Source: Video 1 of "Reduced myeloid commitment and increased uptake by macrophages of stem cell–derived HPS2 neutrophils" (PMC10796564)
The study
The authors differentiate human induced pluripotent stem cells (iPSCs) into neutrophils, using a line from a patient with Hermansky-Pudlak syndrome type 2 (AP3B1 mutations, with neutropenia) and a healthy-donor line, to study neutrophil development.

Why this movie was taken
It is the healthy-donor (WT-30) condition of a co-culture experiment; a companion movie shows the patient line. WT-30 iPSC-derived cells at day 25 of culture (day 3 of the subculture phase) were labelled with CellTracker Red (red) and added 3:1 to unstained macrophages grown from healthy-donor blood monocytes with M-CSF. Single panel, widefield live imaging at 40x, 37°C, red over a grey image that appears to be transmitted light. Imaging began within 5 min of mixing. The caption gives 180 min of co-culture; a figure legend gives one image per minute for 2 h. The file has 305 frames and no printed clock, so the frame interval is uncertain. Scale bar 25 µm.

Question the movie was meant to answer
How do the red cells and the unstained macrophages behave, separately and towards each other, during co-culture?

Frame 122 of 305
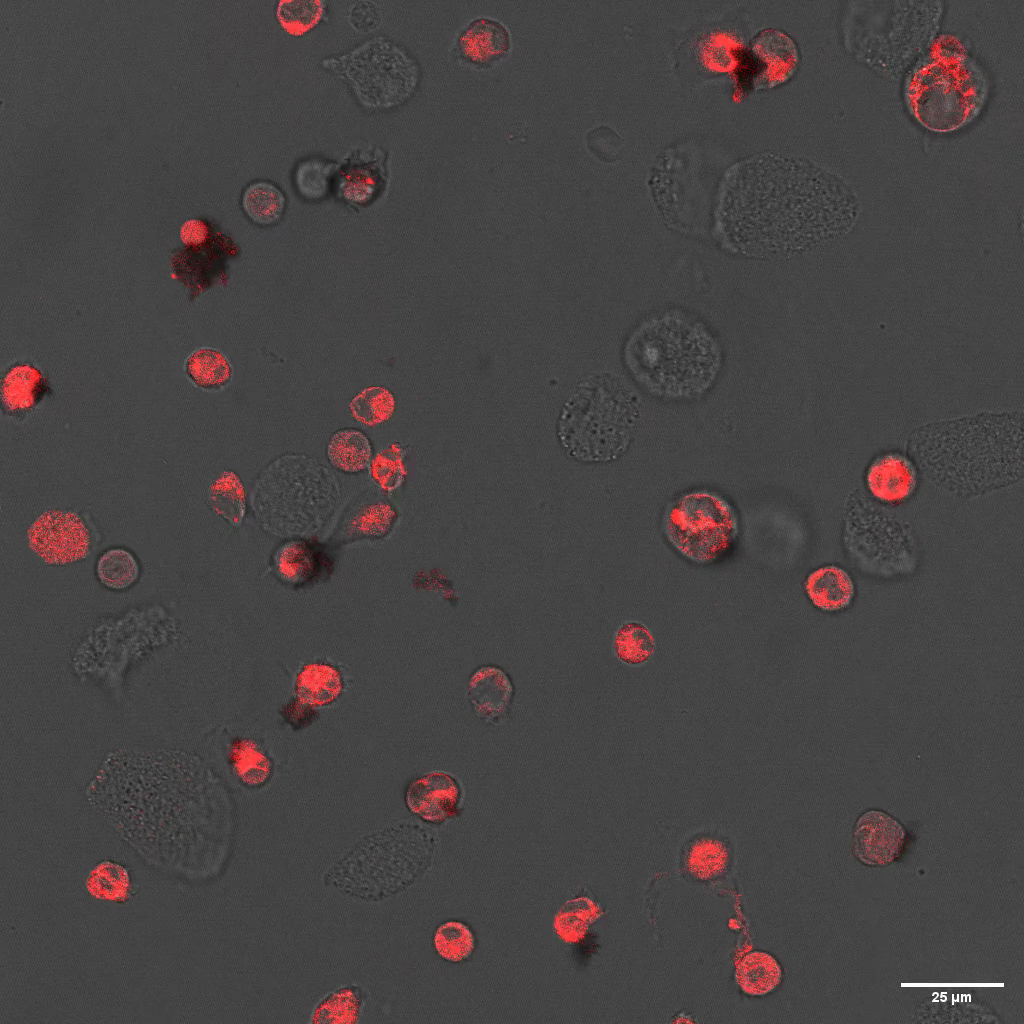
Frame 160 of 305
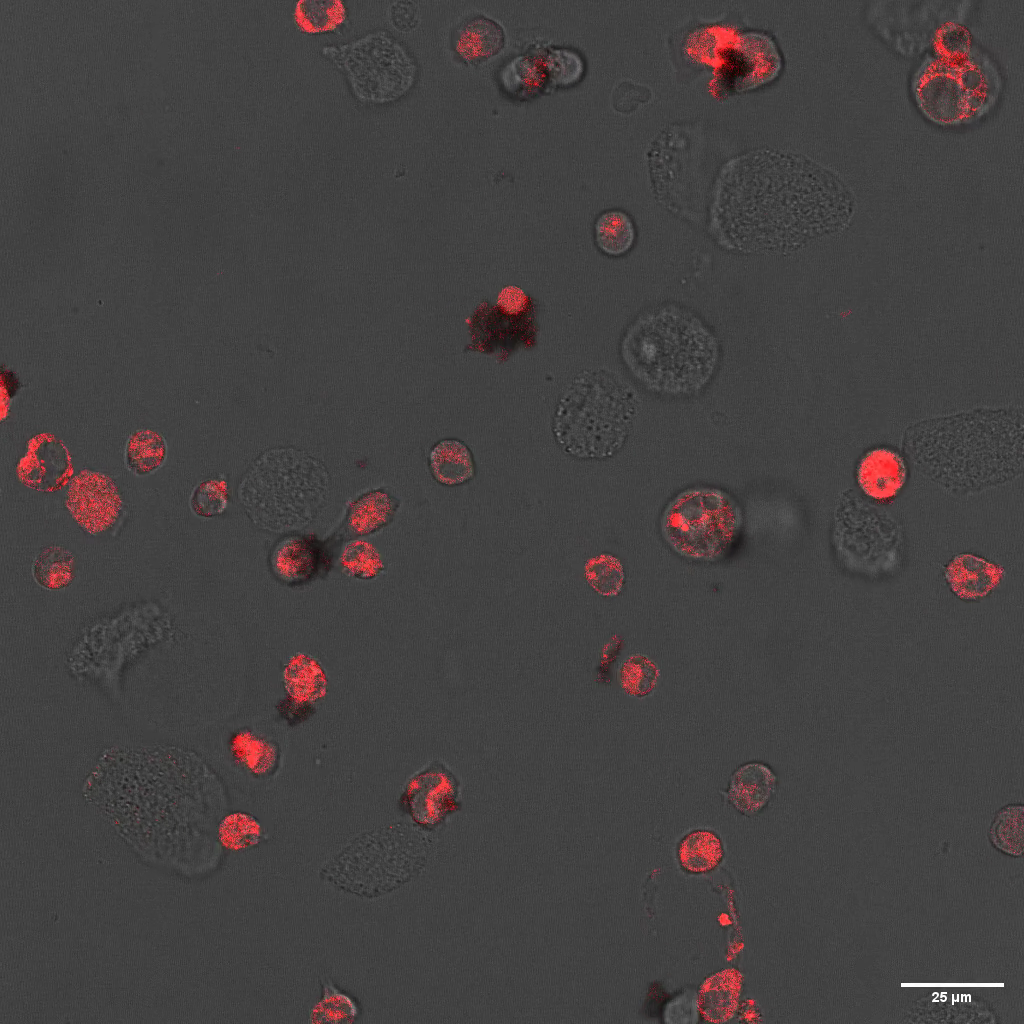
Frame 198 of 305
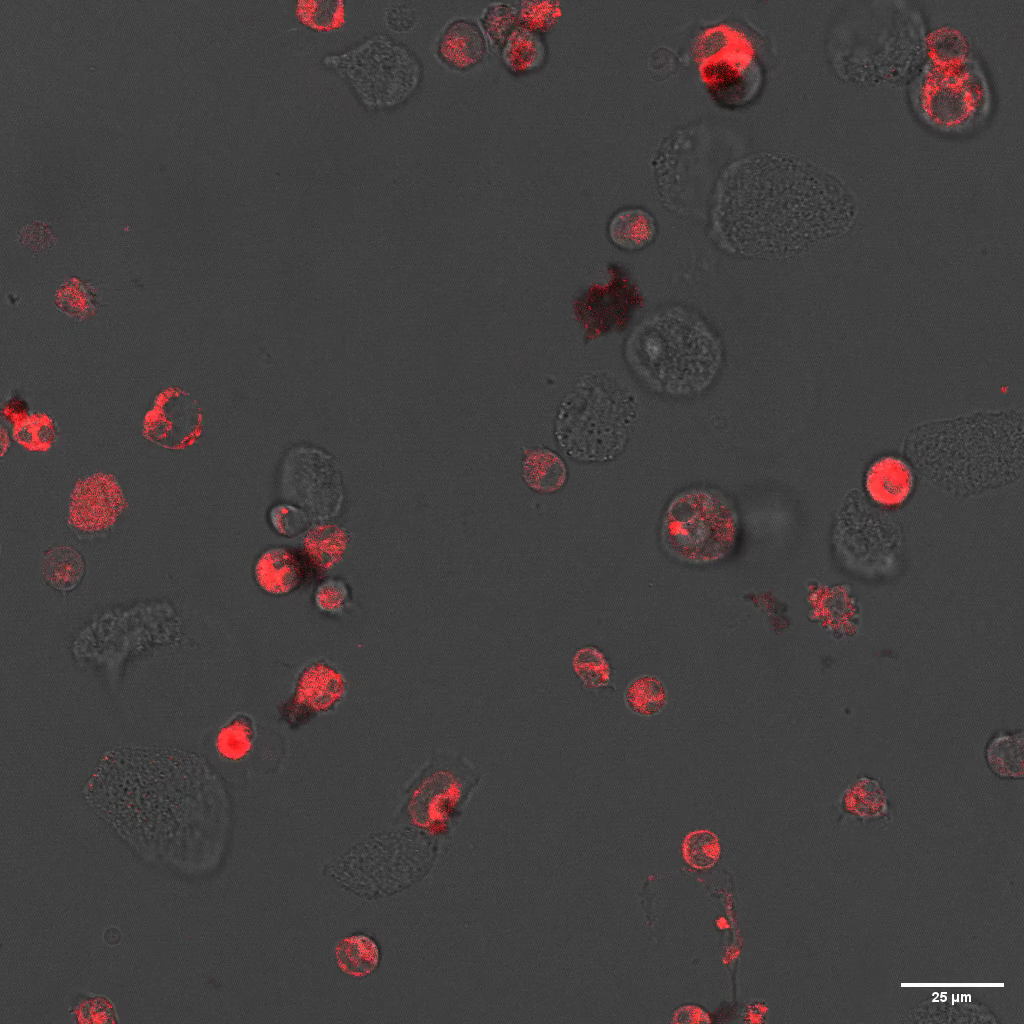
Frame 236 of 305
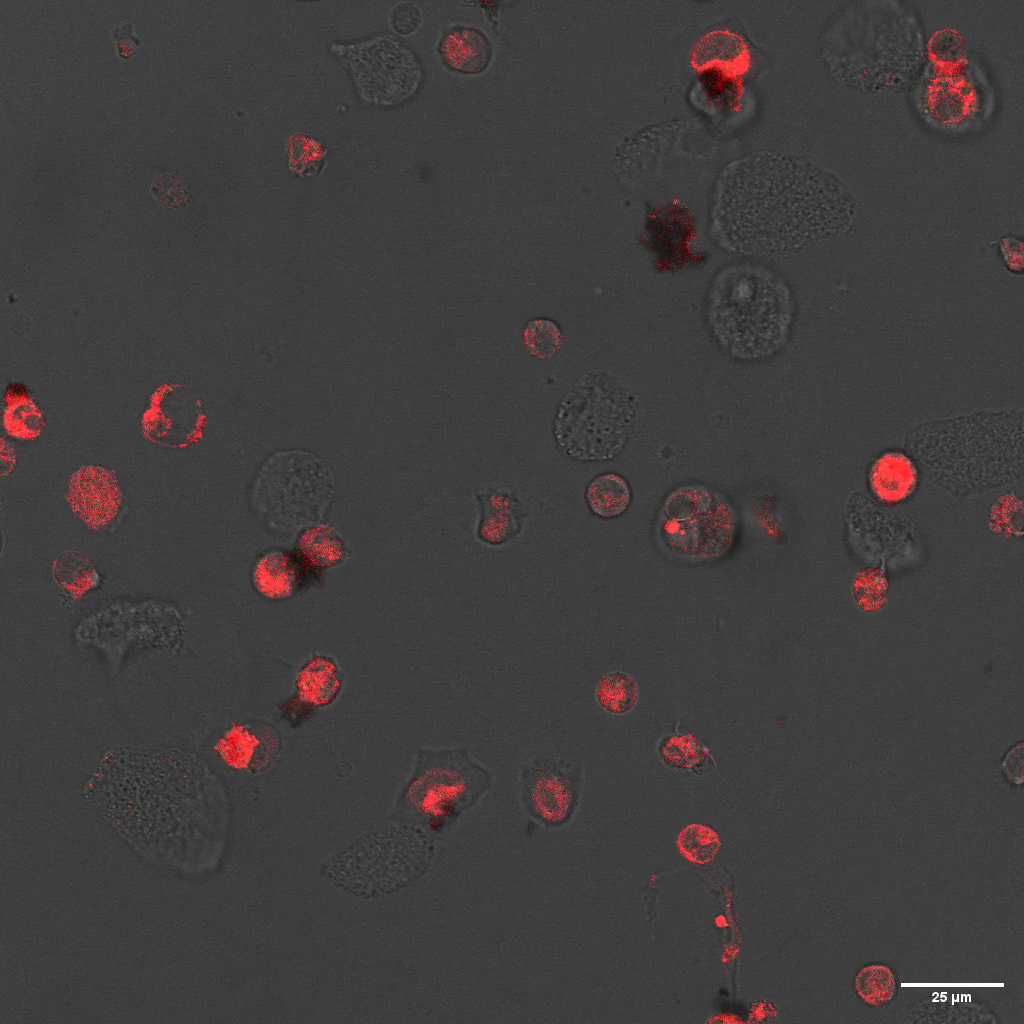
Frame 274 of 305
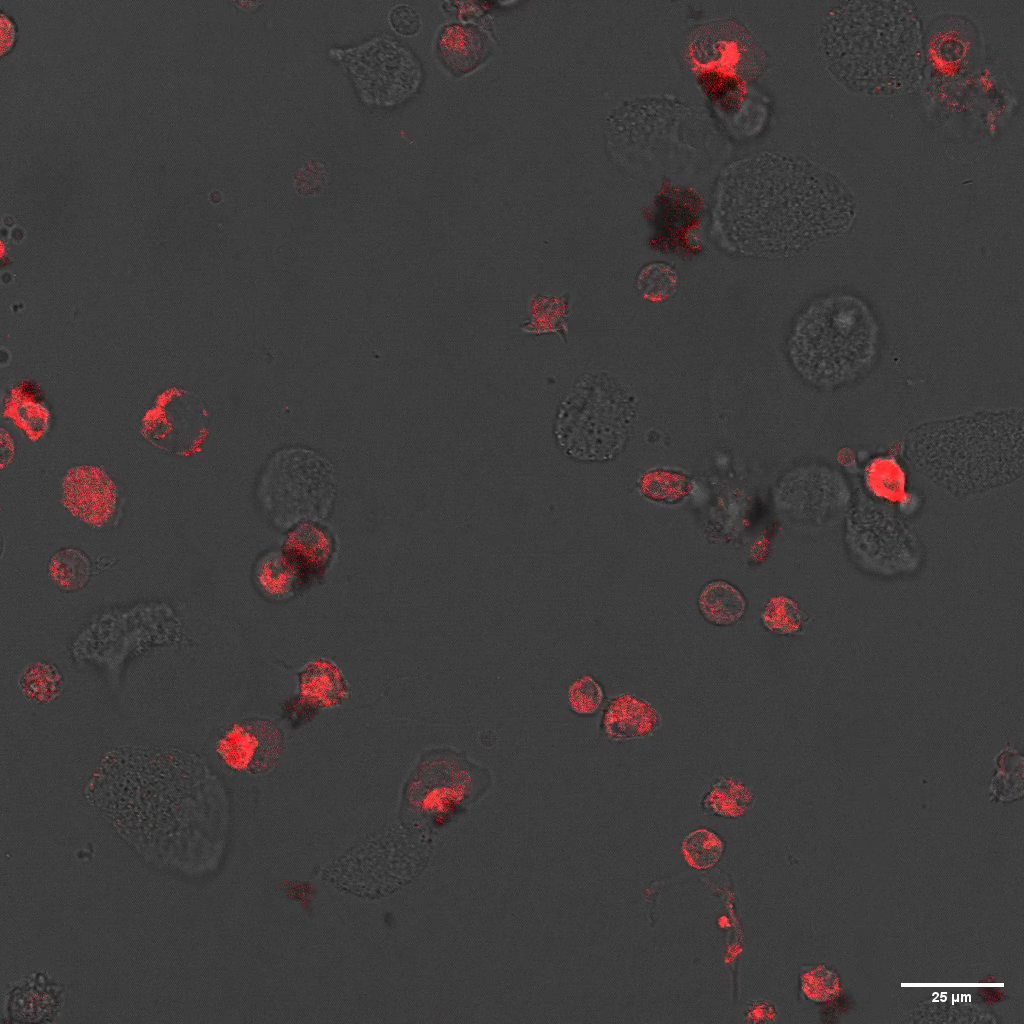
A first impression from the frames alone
Wedged cell loses its dye-free nuclear lobes and brightens about 100 frames before it blebs. Seen: through about frames 122-131 this cell shows dark, dye-free lobes like its neighbours. From about frame 139 it looks brighter while most cells fade, the lobes shrink to spots, and by about frames 157-174 dye fills it almost evenly. It stays round and bright until blebs appear at about frame 272. A nearby stationary round cell does the reverse: it looks evenly filled early and shows a dye-free region from about frame 160, so general fading cannot explain the wedged cell. Inference: the nucleocytoplasmic barrier may fail, the nucleus may condense, or the cytoplasm may concentrate, as a long committed state before visible death. Alternatives are rounding that lifts the nucleus out of the focal plane, or display saturation hiding it.

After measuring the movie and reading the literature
Bright cell's dark nuclear spots shrink before blebbing
One labelled cell (1 of 10 trackable cells) beside a macrophage stays bright while most neighbours fade, its dark nuclear spots shrink to a small crescent, and about 100 frames later it abruptly contracts and blebs; the movie cannot tell nuclear shrinkage from the cell shifting through the imaged plane, and the dark spots never fully go.

What decides this is missing: there is no z-stack, DNA dye or death marker, and the images are clipped. Within that limit, one cell of the 10 that could be tracked shows dark nuclear spots shrinking before its first bleb.

For most of the first 119 frames two dye-free spots, probably nuclear lobes, are plain. Their area falls from about 240 px at frames 90-119 to 7-17 px at 165-194. Compared only at the same red size, the fall remains, 190 to 37 px. Nine tracked neighbours share no frame-to-frame steps with this cell, so focus of the whole field did not cause it.

It is not a loss. Both lobes return at frames 135-139 and 162-164, a crescent persists at 205-248, and a dark spot is there after blebbing begins. Lobe area can swing about fourfold and back within a few frames together with the red disc, and sometimes the red becomes a small disc inside the grey outline, as if this cell moves through the imaged plane. The neighbour offered as a reverse control seems to do that.

The brightening is weaker than it looks: integrated signal is flat and the clipping ceiling rises as the grey darkens. The cell does stay bright while the population median falls from 113 to 77, but retained dye and hidden decline cannot be separated.

Blebbing begins abruptly at frame 272, the outline radius falling from about 25 to 19 px. I read this as death, untested. Movement of this cell (about 42%) and nuclear condensation (about 36%) are nearly level. Steady outline and the neighbour control count against the first; returning lobes count against the second. A lasting barrier failure is unlikely.

The order does not repeat. A second bright cell in this movie loses its dark fraction (0.32 to 0.02) but had a protrusion first. The one bright blebbing cell examined in the patient movie keeps a large dye-free region. The confocal movies cannot test it.

The paper does not describe it. Fig. 3C shows this field, and its 120 min panel matches about frame 65, before the change, so frame times are unreliable too. Early nuclear leakiness in apoptosis is reviewed in PMC7184752. What would be new is a long interval in one cell, which is thin evidence.

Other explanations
1. Nuclear condensation or rounding before death, exclusion intact (about 36%). For: a small dark crescent persists from frame 205 to 298; shrinkage survives area matching; no shared focus step; a second bright, later ragged cell also loses dark fraction. Against: large lobes return at 135-139 and 162-164; the V2 blebbing cell keeps a large dye-free region; no DNA signal.
2. Nucleocytoplasmic barrier failure (about 8%). For: lobe level rises from about 70 to 115-137. Against: dark lobes come back and a dye-poor spot remains after blebbing starts; a small dye need not be held out by pores (inference).
3. More concentrated cytoplasm spilling haze into the lobes (about 12%). For: clipping-corrected level 148 to 198; the second bright cell also brightens. Against: already 173 at frames 42-65; outline does not shrink before about 270; integrated signal flat.
4. Clipping or noise only (about 2%). Against: fall in lobe area at matched size.
Persistent brightness could be less dye export, heavier loading with a hidden decline, or less bleaching; not separable here.

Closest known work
PMC7184752 (opened, passages) is the nearest: a review reporting that nuclear envelope permeability rises in apoptosis, by caspase-dependent and independent routes, sometimes before caspase activation, with influx of large proteins. Same: nuclear filling before overt death would fit. Differs: protein reporters in other cells; here a dye, no barrier probe, and lobes that come back. Left as new, if real: only a long interval of reduced nuclear exclusion before blebbing in 1 iPSC-derived neutrophil-like cell.
Abstracts only, not opened: PMC10329692 (nuclear condensation and blebbing followed in single neuronal cells); PMC10476967 (caspase cleavage of nuclear pores); PMC2063393 (MRP exports BCECF, a lead for why cells lose dye). No paper found on CellTracker exclusion before neutrophil blebbing; the search covers titles and abstracts only.

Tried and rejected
Field-wide focus drift: macrophage sharpness does not follow the cell (rho -0.02) and 9 of 9 tracked neighbours share no steps with it; rejected. Duplicate frames: none in V1 or V2. Clipping alone: rejected by area matching, though it limits every brightness claim. Neighbour (702,850) as proof of specificity: rejected, its change looks like a change of imaged plane. Second bright V1 cell as a replicate of the order: rejected, protrusion came first. Converting frames to minutes: rejected, three sources disagree. Failed runs: a check (memory; redone) and the neighbour control in a check (redone). Two other comparators in a check had broken tracks and were not used.

